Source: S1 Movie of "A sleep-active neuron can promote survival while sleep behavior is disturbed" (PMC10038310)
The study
The authors express mutant ion channels in the single neuron RIS to set its activity lower or higher, and test what this does to sleep behaviour, nervous system activity and survival in starved, arrested first-stage (L1) larvae.

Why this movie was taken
It is the sample for one strain in a series of six. The strain is RIS::twk-18gf, which carries a leaky potassium channel meant to inactivate RIS strongly. One larva, about 48 h without food, is in an agarose microchamber. All neurons express the calcium sensor GCaMP6s (grey levels, brighter when calcium is higher). Left: fluorescence image. Right, absent in the first frame and present in the last: plots of neuronal activity (head neurons measured as one combined signal; top) and speed (head, µm/s; bottom) against time, 0 to 3 h. Images were taken every 10 s for 3 h; 1 s of movie is 1 min. The image panel is larger in the last frame than in the first. No scale bar.

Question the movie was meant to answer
How do overall neuronal activity and movement vary over 3 h in this strain, and are they related?

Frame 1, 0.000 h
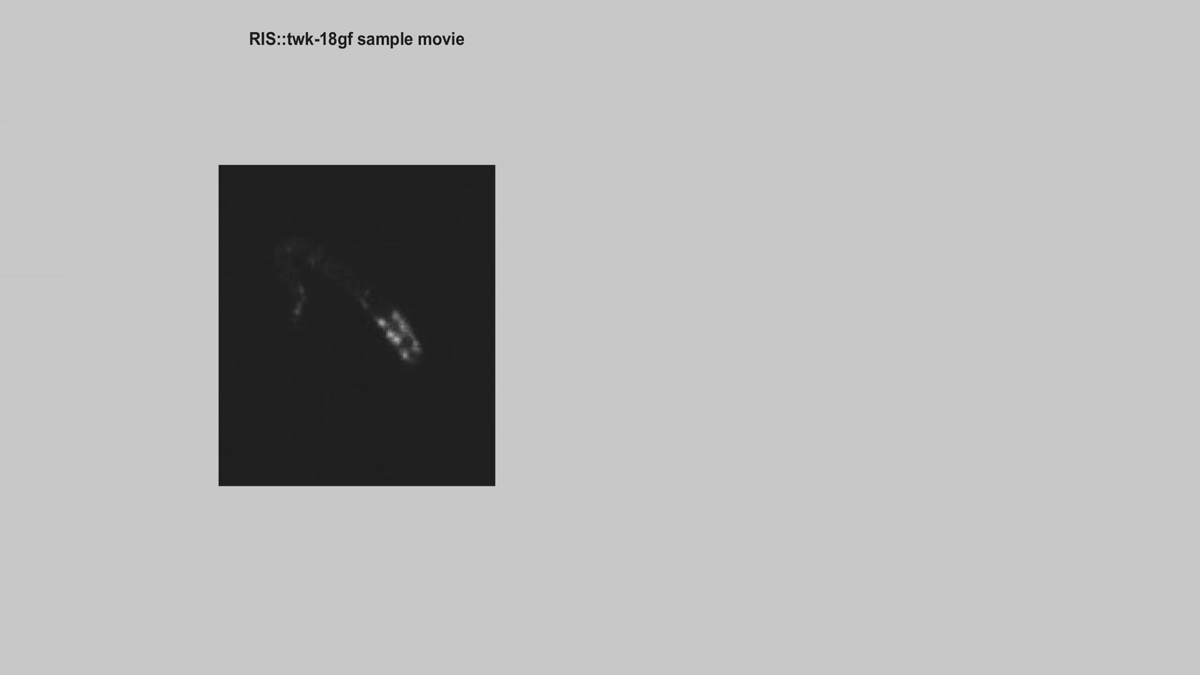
This starved, arrested first-stage larva carries most of its neurons in head ganglia packed around the pharynx and nerve ring, with motor neurons along the ventral cord and a smaller group in the tail. GCaMP6s in all of them reports calcium, which rises as neurons depolarise. That layout shows here: head neurons form bright clusters flanking a darker core, probably the pharynx, while the cord is faint and the tail group is a small, dimmer cluster. Cell density and sensor level also contribute, so this contrast does not by itself mean the head is more active.

In other work, RIS, a single GABAergic and peptidergic interneuron, depolarises at sleep onset and releases FLP-11 neuropeptides, which dampen wake-promoting circuits and stop movement. Here the leaky TWK-18 channel should let potassium out of RIS and hold it hyperpolarised. The recording therefore asks whether head-wide calcium and locomotion still fall together into quiet bouts when this brake is disabled, or stay high.

The larva now holds a deep bend in its posterior body, with the anterior fairly straight, and many head neurons show signal. The bend would fit crawling or swimming, but one frame gives neither speed nor a calcium baseline, so wakefulness is only a guess. RIS itself cannot be picked out.

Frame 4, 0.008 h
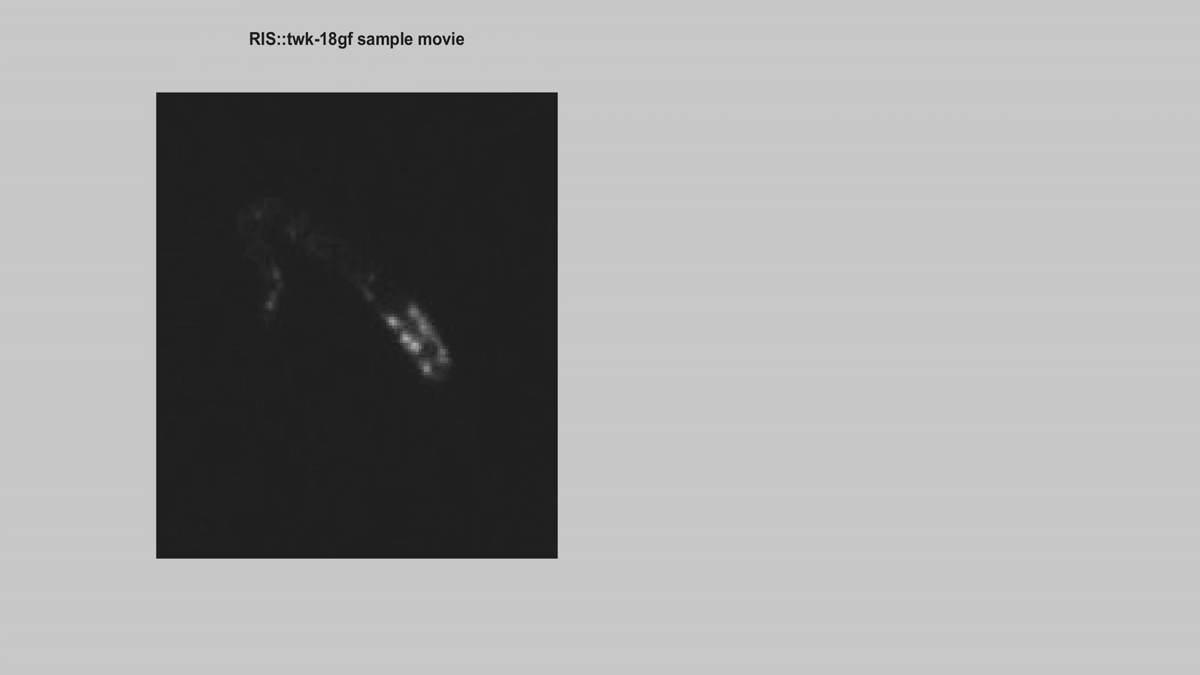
The larva's behaviour cannot be read yet, because the opening image is simply shown again at a larger size. Its posterior bend, its tail and every bright head neuron keep the same arrangement, too exactly for separate exposures of a living animal. Neither the unchanged pose nor the unchanged calcium signal therefore reports a pause, let alone sleep.

What to look for is known from other work. When starved first-stage larvae fall asleep, locomotion stops and head-neuron GCaMP6s signal drops, on average to about 82% of its level before the bout; larvae without RIS, or without the transcription factor APTF-1 that RIS needs, sleep very little (PMC6264389). If the leaky channel silences RIS, this larva should rarely show the two changes together, but nothing here tests that.

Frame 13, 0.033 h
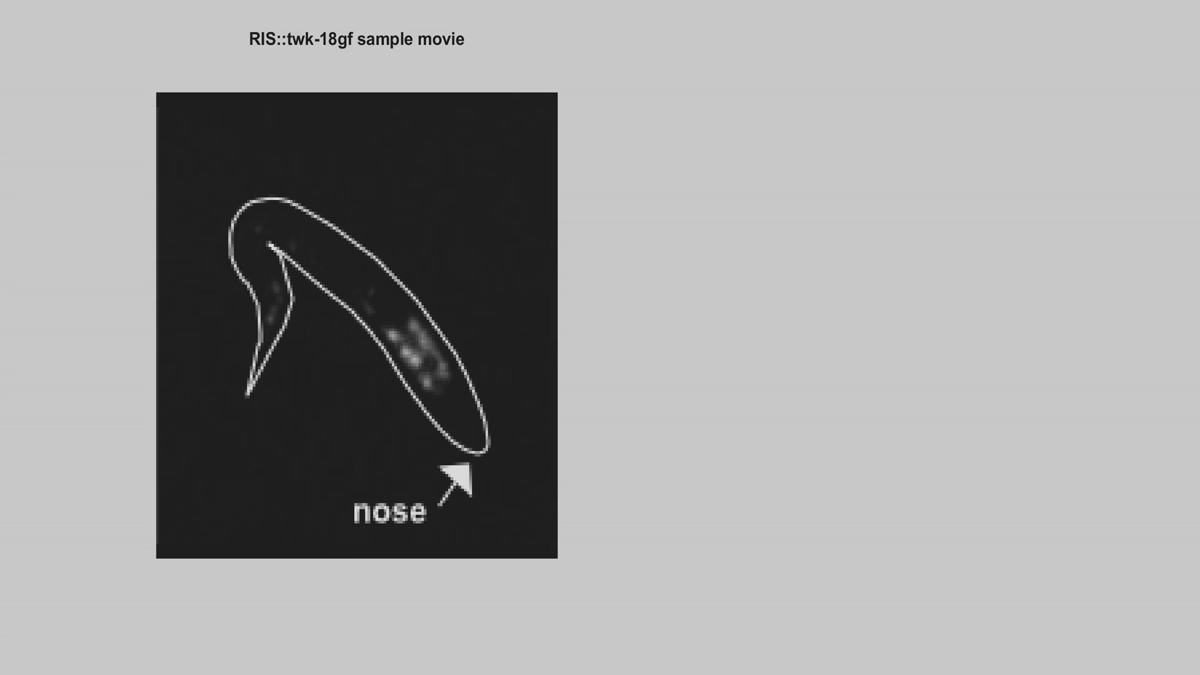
The larva's pose and the arrangement of its labelled neurons have not changed, and the drawn outline and "nose" label show that this is still an annotated still rather than behaviour. The head and tail neurons look dimmer and softer all at once when the outline appears, then stay constant, so the dimming probably comes from redrawing the image rather than from a fall in calcium like that seen in sleep.

The outline does clarify the anatomy. The bright head neurons sit well behind the nose, as expected for cell bodies gathered around the pharynx and nerve ring. In C. elegans generally, many head sensory neurons send thin dendrites forward to the nose. These do not show here, perhaps because the sensor sits mainly in nuclei, as in the pan-neuronal GCaMP6s used earlier in starved larvae (PMC6264389). The tail ganglia likewise end short of the tapering tail tip.

Whether RIS inactivation alters calcium or movement cannot yet be judged.

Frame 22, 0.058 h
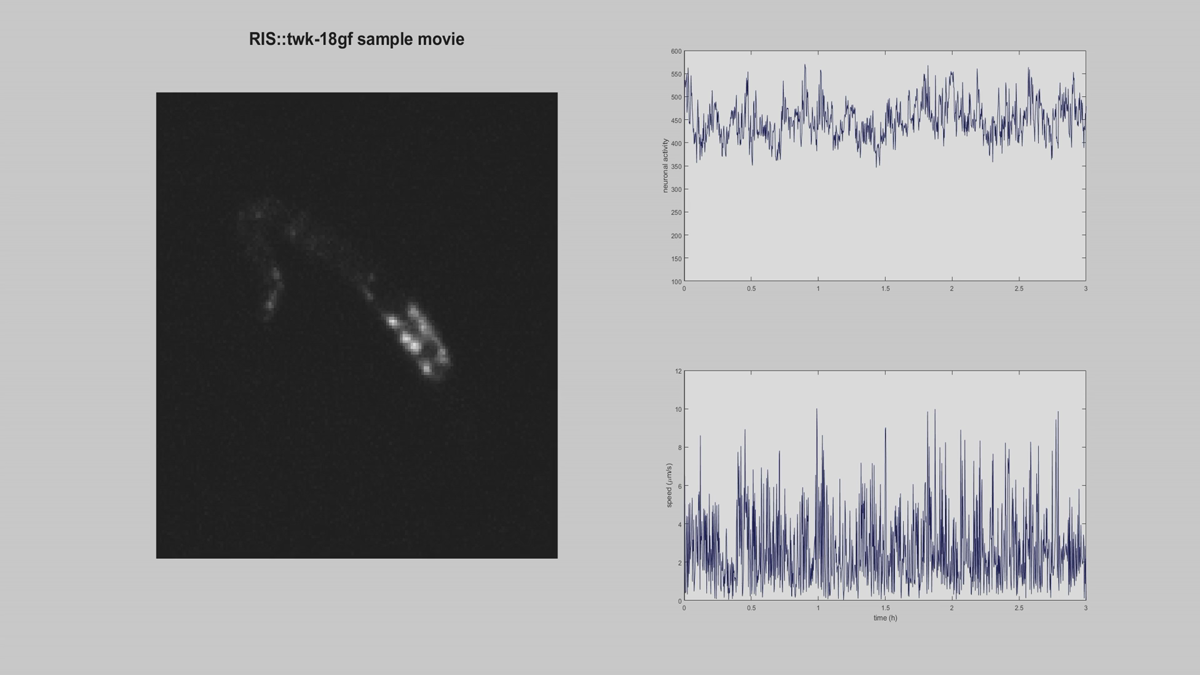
This larva's nervous system stays active through most of the recording: the completed 3 h traces now shown put combined head-neuron calcium at about 350 to 570, with no sustained collapse. Head speed is similarly restless, mostly about 1 to 5 µm/s with bursts near 10.

One lull, lasting about 7 minutes from 0.27 h, has speeds mostly below 2 µm/s, yet calcium stays within its usual range. Slowing there lacks the clear network-wide calcium fall that accompanies RIS-driven sleep in other work. That fits a hyperpolarised RIS failing to dampen wake circuits, although this movie has no control larva. Calcium and speed are loosely linked at best: both run high near 1.8 to 1.9 h, probably because locomotor circuits contribute to the signal or arousal drives both, but the broadest calcium high, near 2.0 h, comes with only moderate speed.

The larva itself keeps its pose, and its neurons regain their original brightness once the annotation clears, supporting an image-processing cause for the earlier dimming.

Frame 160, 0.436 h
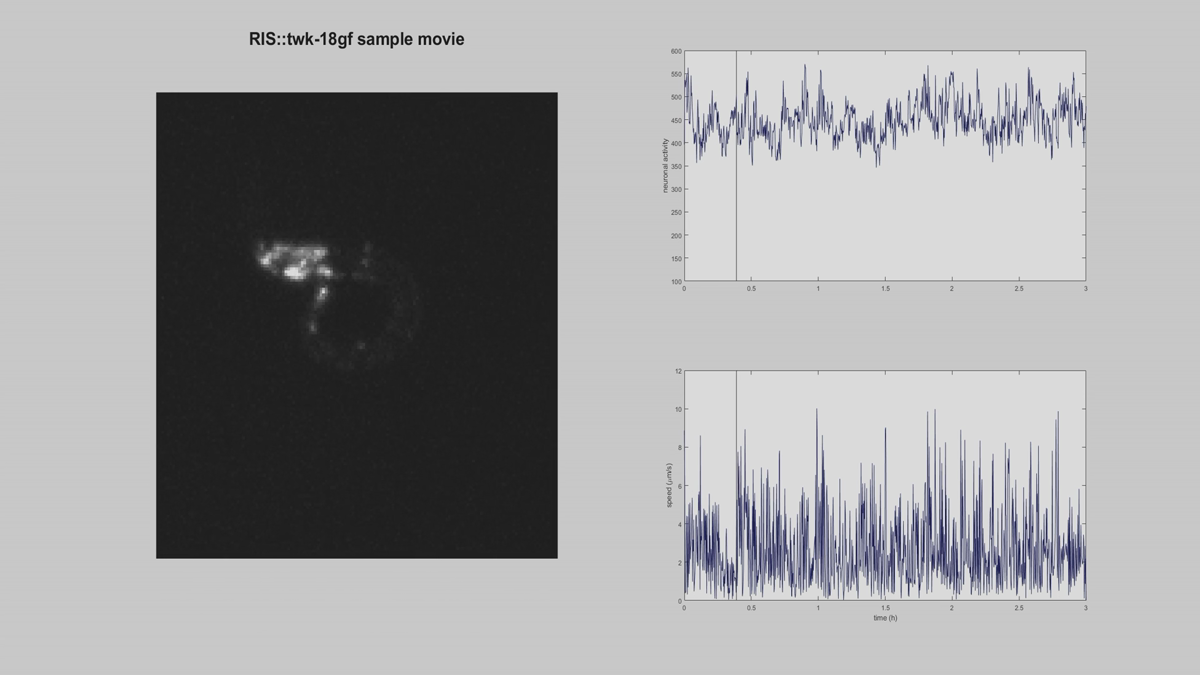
The larva ends a slow spell held in a tight coil, yet its head neurons have not fallen silent. Earlier it is plainly awake: its head points in new directions and its body changes between hooks, arches and S-shapes from one view to the next. Ventral cord motor neurons presumably drive these bends by contracting muscle on one side while relaxing the other.

Head speed falls near 0.27 h. At first only the head slows, while the body still changes from a U to an open S, a loop and a nearly straight S. From about 0.32 h the larva curls up with its tail ganglia beside its head and keeps nearly that coil until the plot cursor, now near 0.38 h, with head speed down to about 1.2 µm/s.

Combined calcium sags to about 370 as the slowing begins, no lower than the dip near 0.1 h when the larva was moving faster, then climbs back to about 450 to 475 during the stillest part. Movement can thus nearly stop while the network recovers its activity, the opposite of RIS-driven sleep, in which both fall. Quiet wakefulness fits best, though a brief sleep attempt that fails to silence the network remains possible. Changes in single head neurons are ambiguous, because rolling and focus also alter their brightness.

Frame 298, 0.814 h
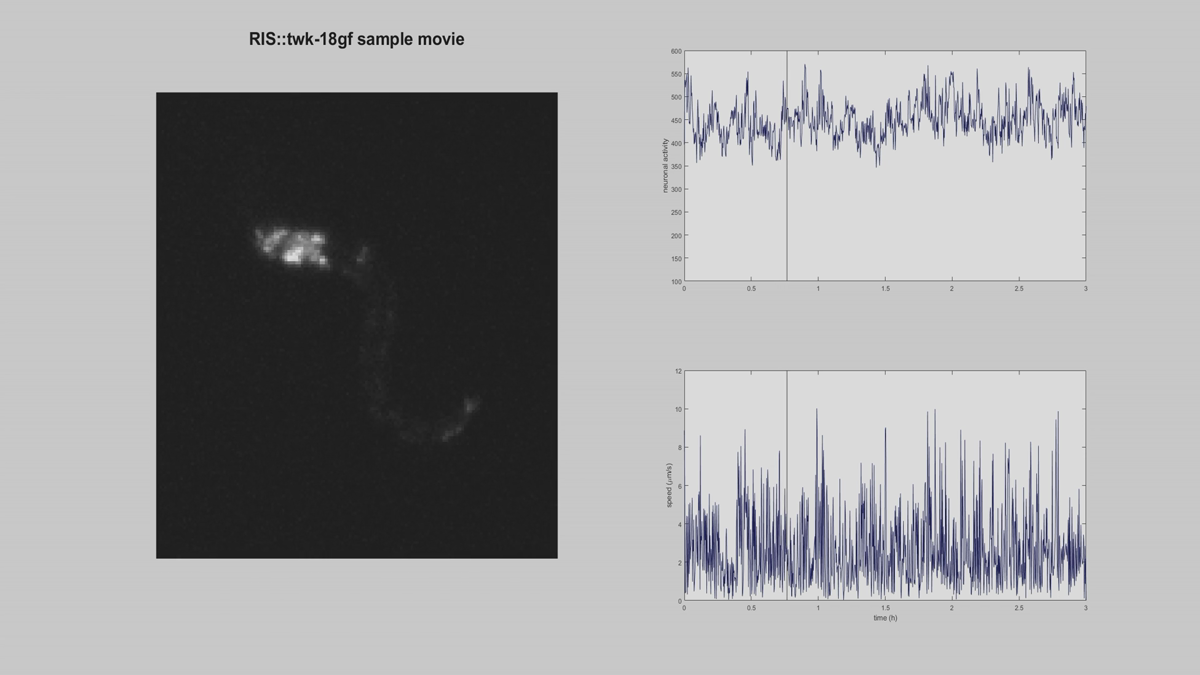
The larva breaks out of its slow spell into its most vigorous movement so far. Within about half a minute of the held coil it has opened into an arch with a new heading, and from about 0.39 to 0.5 h its head averages about 4 µm/s with bursts to nearly 9. So abrupt a change suggests that the locomotor circuits were poised rather than deeply inhibited, as expected if RIS supplies little FLP-11.

Combined calcium peaks near 550 around 0.47 h, within this burst, falls briefly to about 350 near 0.5 h, stays low at around 400 near 0.66 to 0.72 h, then recovers by the cursor at about 0.77 h. Speed bursts continue around these dips, reaching roughly 6 to 8 µm/s. Calcium can thus fall without the larva settling, the converse of the earlier slow spell. Either the network fluctuates without RIS coordinating calcium and movement into sleep, or posture and focus alter the head signal; one larva cannot separate these.

Its body passes through arches, S-shapes and tight coils to the present open S. It keeps revisiting similar places, probably because the chamber confines it; views this far apart cannot separate forward runs from reversals.

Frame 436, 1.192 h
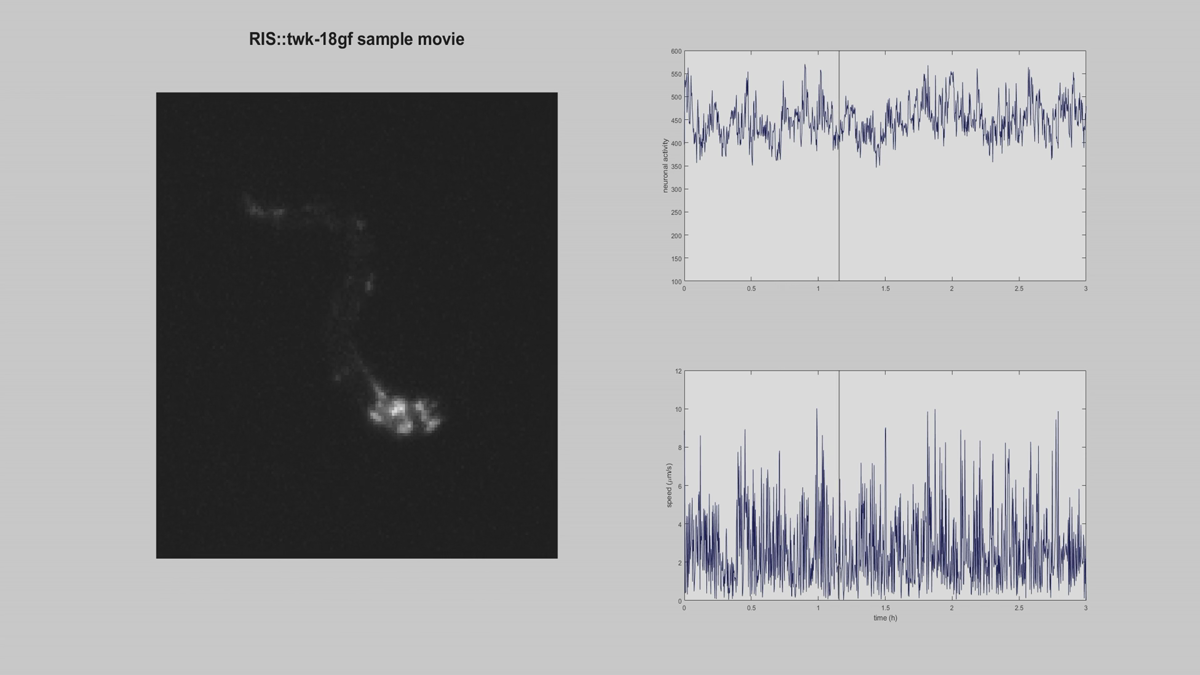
The larva remains awake and keeps reversing its heading: it opens from an S into a broad arch, coils until its tail ganglia lie beside the head, uncoils, coils again and is now stretched out with its head pointing roughly opposite to before. Such repeated deep bends resemble the omega turns that reorient awake worms in other work, though chamber walls may also force them.

Combined head calcium peaks near 570 around 0.9 h without an outstanding speed burst. The fastest burst, about 10 µm/s near 0.99 h, instead comes while calcium is dipping to about 385. Calcium then climbs to about 560 near 1.02 h, a minute or two later, as further bursts reach about 8 µm/s. Arousal or motor circuits may couple the two at times, perhaps with a lag, but not consistently. By the cursor near 1.15 h calcium has eased to the lower part of its usual range, with no lasting standstill.

A bright strand runs backward from the head neurons, probably the anterior ventral nerve cord. It is also visible in both coils, so rolling or focus explains it better than newly raised calcium.

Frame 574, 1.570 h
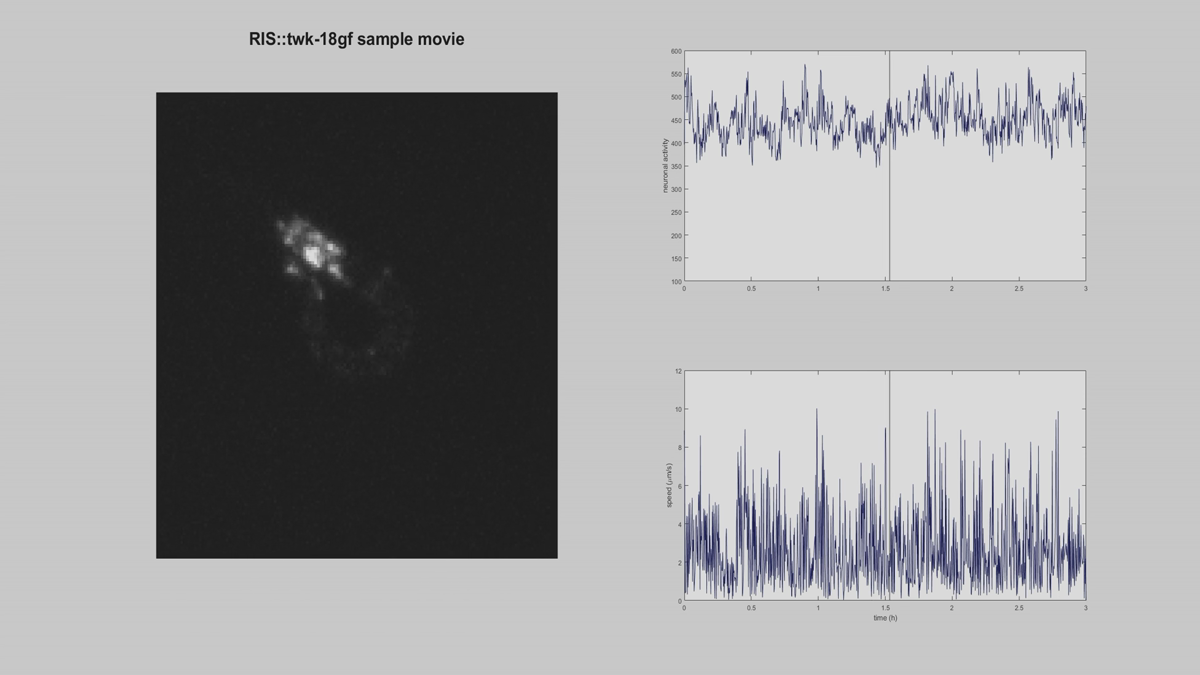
The larva passes through its lowest calcium so far without resting. Combined head calcium touches about 345 near 1.44 h, but over those minutes the body changes from an elongated loop to a C, an inverted U, a tight coil with the tail ganglia beside the head and an open S, mostly with a new shape in every view 20 s apart. Head speed averages nearly 3 µm/s, with a burst to about 7 just before the low and another to about 9 at 1.5 h. Locomotor circuits therefore keep working while the pooled signal is at its floor, which argues against a sleep bout. A fluctuation in wake circuits could produce the dip; tilt of the head neurons out of focus could deepen it.

The closest thing to a pause comes afterwards. From about 1.51 h to the cursor near 1.53 h the larva keeps nearly the same coil for about a minute and a half, with head speed near 2 µm/s, while calcium has already risen to about 465. As in the slow spell near 0.3 h, a quieter posture goes with recovered rather than collapsed head activity. That fits quiet wakefulness and a disabled RIS brake, though some residual RIS output cannot be excluded.

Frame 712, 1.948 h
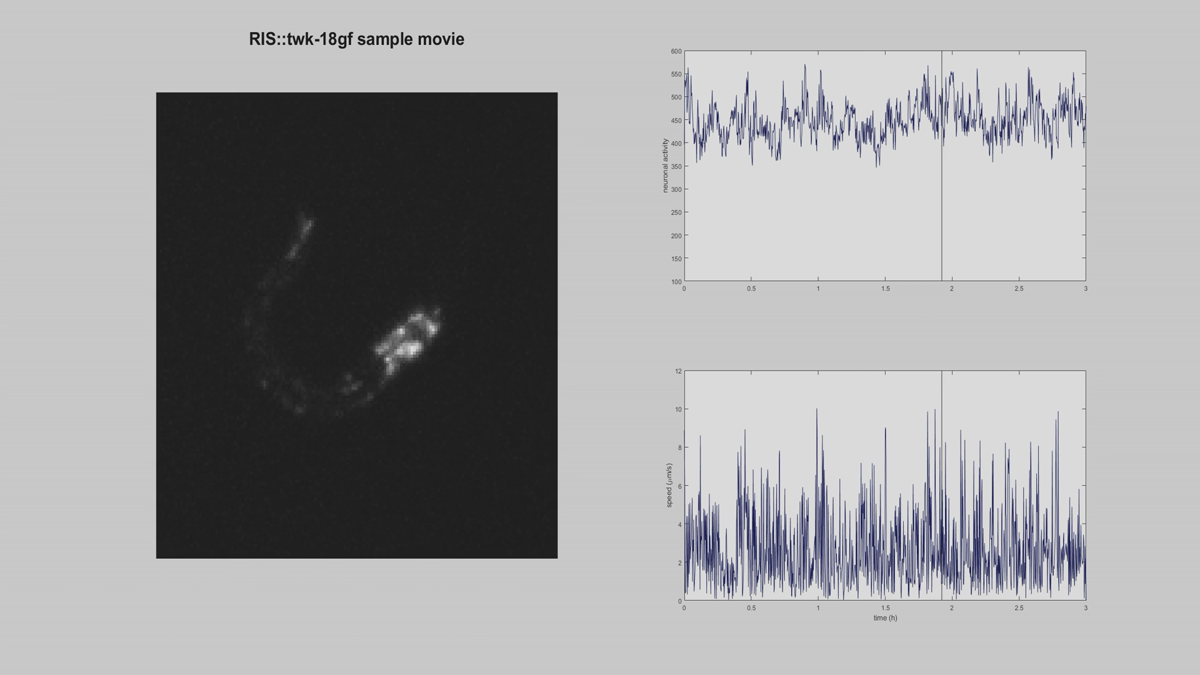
The larva moves into a more aroused spell, with combined head calcium and locomotion both rising. Calcium climbs unevenly from its low near 1.44 h to about 570 around 1.82 h. Head speed stays moderate for much of that climb, then bursts to nearly 10 µm/s twice, near 1.82 and 1.87 h, each time alongside a calcium peak. A slow rise in arousal, perhaps through neuromodulators, could lift activity across many head neurons and make fast movement more likely; added motor-circuit activity could also contribute, though changes in focus may distort the calcium trace.

The larva uncoils into an S, folds into a U, coils tightly around its own tail, then stretches out facing roughly the opposite way before turning back into the present hook. Its head neurons stay bright even in the coil near 1.76 h, so coiling alone neither means rest nor necessarily lowers the signal. Calcium falls back to about 410 to 440 after the second burst and is rising again by the cursor near 1.92 h, with no lasting quiet.

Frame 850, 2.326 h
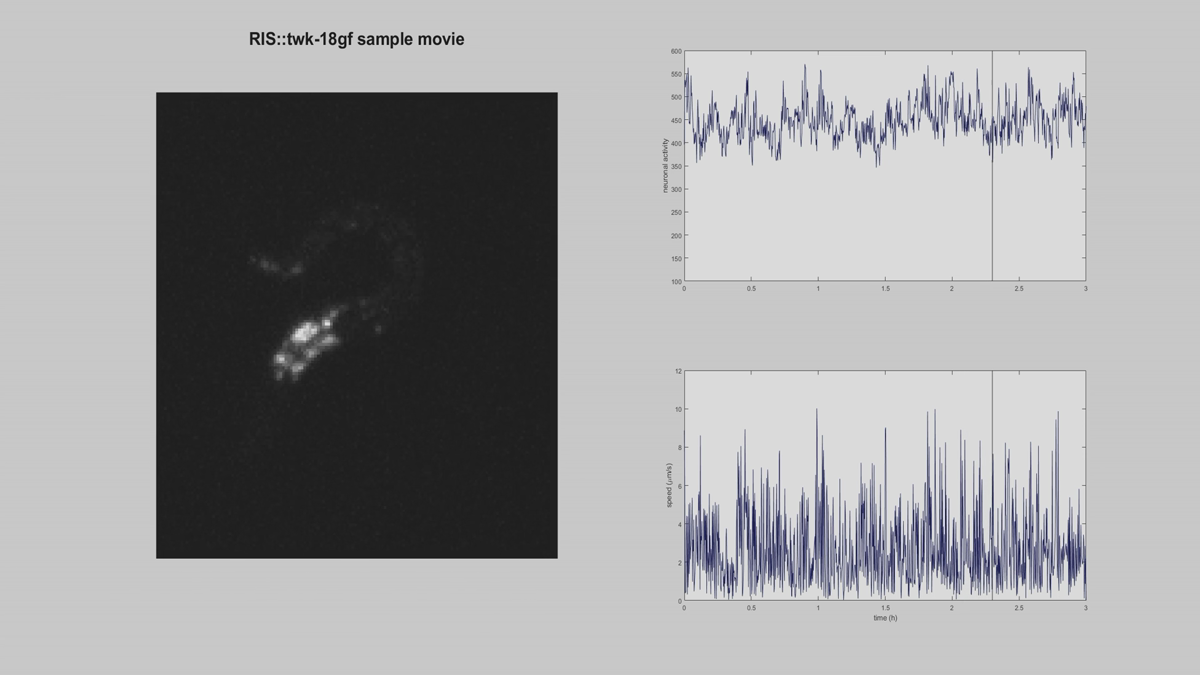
The larva's head neurons reach their broadest calcium high, then drop, and movement follows neither. Combined calcium holds near 550 around 2.0 h, the highest sustained level so far, while head speed is only moderate, mostly 1.5 to 3 µm/s. It eases, peaks again near 2.2 h, then drops to roughly 360 at the cursor near 2.3 h, where head speed bursts to nearly 8 µm/s. Locomotor drive is thus modest at the top of the pooled signal and strong at the bottom. This repeats the mismatch near 0.5 h and suggests that such dips are not sleep bouts. Without working RIS output, calcium in the head circuits may fluctuate without being tied to motor arrest, though tilt and focus could also deepen a dip.

The larva coils with its tail ganglia beside its head, opens into an S, then swings its head round into a hook. Between 2.19 and 2.24 h its head returns twice to nearly the same place, but in between it swings away and back while the body passes through S-shapes, a U and a loop. A matching posture here means a return, probably within a confining chamber, and not stillness.

